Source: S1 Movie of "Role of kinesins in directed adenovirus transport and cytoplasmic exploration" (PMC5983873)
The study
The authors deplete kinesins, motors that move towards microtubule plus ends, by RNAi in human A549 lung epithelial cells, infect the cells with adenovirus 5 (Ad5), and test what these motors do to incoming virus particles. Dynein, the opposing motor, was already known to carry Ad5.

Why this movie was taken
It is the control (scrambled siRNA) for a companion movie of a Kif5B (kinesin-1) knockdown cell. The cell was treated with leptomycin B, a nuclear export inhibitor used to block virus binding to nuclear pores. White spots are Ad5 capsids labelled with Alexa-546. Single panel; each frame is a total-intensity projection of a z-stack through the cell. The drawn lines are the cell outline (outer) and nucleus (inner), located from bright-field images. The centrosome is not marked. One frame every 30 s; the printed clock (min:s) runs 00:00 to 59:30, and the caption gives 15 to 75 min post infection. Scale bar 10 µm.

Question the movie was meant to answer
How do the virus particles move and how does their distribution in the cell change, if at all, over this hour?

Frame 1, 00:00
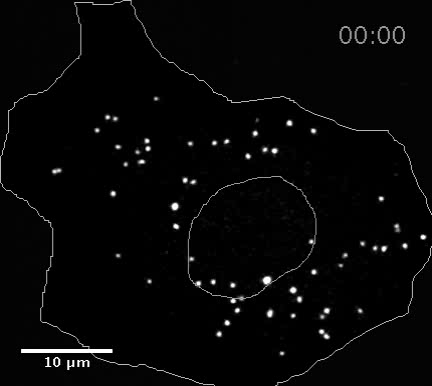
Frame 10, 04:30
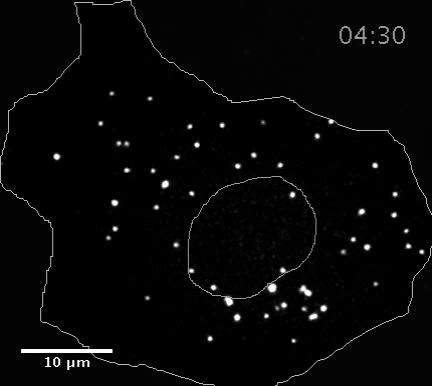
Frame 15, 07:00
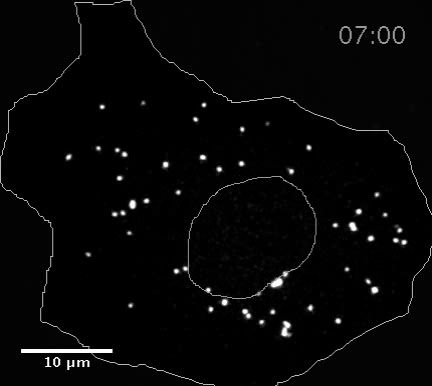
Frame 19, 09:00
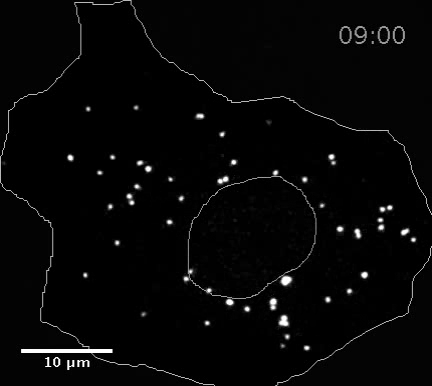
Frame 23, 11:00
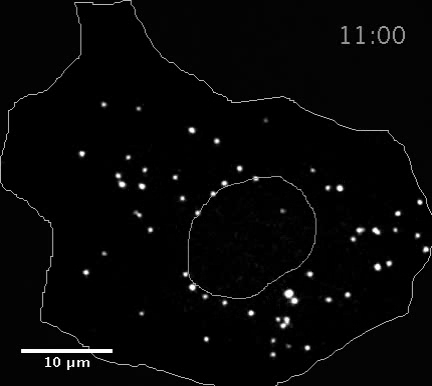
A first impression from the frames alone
No lasting juxtanuclear focus forms in an hour of nuclear-export block, despite repeated transient gatherings. Seen: the tight gathering beside the upper-left nuclear edge at 24:30 opens by 25:30. Later bands and rows (37:00, 52:00) also dissolve, and capsids end broadly spread at 59:30. Known from the background: in leptomycin-treated U2OS cells capsids arrest at the microtubule-organizing centre, so a persistent focus was a reasonable expectation. Inference: in this A549 cell, attraction to a centre may be continually undone by plus-end motors, so capsids explore the cytoplasm and do not end up trapped. Cell type, capsid number or a weakly focused microtubule array could also explain it.

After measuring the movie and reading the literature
Control-cell virus particles gather briefly, without lasting focus
In one normal-kinesin cell with nuclear export blocked, all ten brief crowds of incoming adenovirus particles thinned out within five minutes and no tight lasting pile formed, as the source paper already shows for this same cell.

What cannot be tested comes first: no centrosome or microtubules are marked, so no crowd in this movie can be tied to a centre, and there is only one control and one knockdown cell.

In the control cell no lasting tight focus forms. Ten separate crowds of six or more capsids within 2 um appeared, and all ten fell to half or less within five minutes. In the Kif5B-knockdown cell three of eight did. The knockdown's densest 5.8-um box grows from a density ratio of 7.3 to 13.2 and stays within 4.4 um; the control's lies between 4.9 and 7.7. Planted foci were detectable in time-averaged windows.

Several measurements go against a clean contrast. Peak crowding in single frames is the same in both cells (14.3% and 14.6%). No knockdown crowd kept six capsids for five minutes either, so its concentration is several micrometres wide. The control ratio also rises modestly, and the spread of capsids shrinks in both cells. From frame 41 the control's densest sites stay in the upper left.

The gathering at 24:30 is real, with eight capsids within 2 um, and still a lump at 25:30. But "repeated gatherings" is weak: 2 of 120 frames pass a chance test at 2 um and none at 3 um, though merged spots make it conservative. The rows at 37:00 and 52:00 fail in 0 of 5 frames passing. "Broadly spread" also misses that capsids shift to one side: the upper left gains from about 20 to 32 per frame while the right falls from 13 to 2, then returns to 6.

The best explanation for the missing focus is the authors': kinesin-1 opposes dynein. It rests on their counts, 9.1% of control against 90.1% of knockdown cells, with rescue. That kinesin pulls individual gatherings apart is untested. About 9% of control cells do accumulate capsids, and 10 of 23 live knockdown cells showed no net movement, so neither outcome is universal.

The paper reports this: Fig 4A boxes the upper-left region of this very cell and shows capsids dispersed at 60 min, and the text gives 2 of 24 control against 13 of 23 knockdown cells moving inward. PMC8826800, also opened, shows the opposite outcome in U2OS cells. All six figures and the supplements were checked. Only gathering lifetimes and the one-sided shift remain unreported, each from one cell.

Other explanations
1. Chance crowding of independently wandering capsids makes the gatherings: about 70% for most of them, and compatible with the main explanation. For: 2 of 120 frames at 2 um, 0 of 120 at 3 um, 0 of 5 row frames pass. Against: frame 50 beat 60 of 60 resamplings, and merging makes the test conservative.
2. Cell type: leptomycin B traps capsids at the centrosome in U2OS (PMC8826800) but rarely in A549. A fair description, about 10% as main cause; A549 cells do accumulate after Kif5B loss.
3. Too few capsids: about 3%; knockdown has 46-60 spots and concentrates, planted foci are detectable.
4. A weakly focused microtubule array or an unusual centrosome position in this cell: about 5%, not testable here; the paper describes A549 arrays as radial.
5. A loose centrosome-side territory does form (upper left from frame 41) and only a tight focus is absent: about 10-15% that this reflects real attraction; no marker, one cell.
6. Artefact of bleaching, drift or projection: about 3%; spot number stable, a nearly immobile spot shifts only ~1 um over most of the hour. Projection could create apparent clusters, not hide a focus.

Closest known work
PMC5983873 (opened; source and nearest): same cell, same observation, same explanation, with population counts and rescue. Left as new: only the lifetime of gatherings (10 of 10 halved within 5 min, one cell) and the one-sided shift (one cell).
PMC8826800 (opened): U2OS with 20 nM leptomycin B, strong Ad5 accumulation at the pericentrin-marked centrosome for up to 8 h, also in enucleated cells; opposite outcome, other cell type, fixed images.
PMC3185697 (not opened; search abstract): microtubule motions of adenovirus both towards and away from the nucleus, faster with dynactin.
PMC3185799 (not opened; search abstract): review of dynein recruitment.

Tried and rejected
First density null without spot spacing was biased high; replaced. Overlapping frames counted as events (n=23 vs 24) replaced by separate events (10 vs 8). Earlier statement that planted foci exceed anything in the control narrowed: true for time-averaged windows only, since single frames reach 14.3%. Row test negative (0 of 5 frames). Nuclear movement from background haze: inconclusive. Late best box (174,138) peaks at 9.5 spots in frames 81-90 but falls to 5.1 by 111-120.

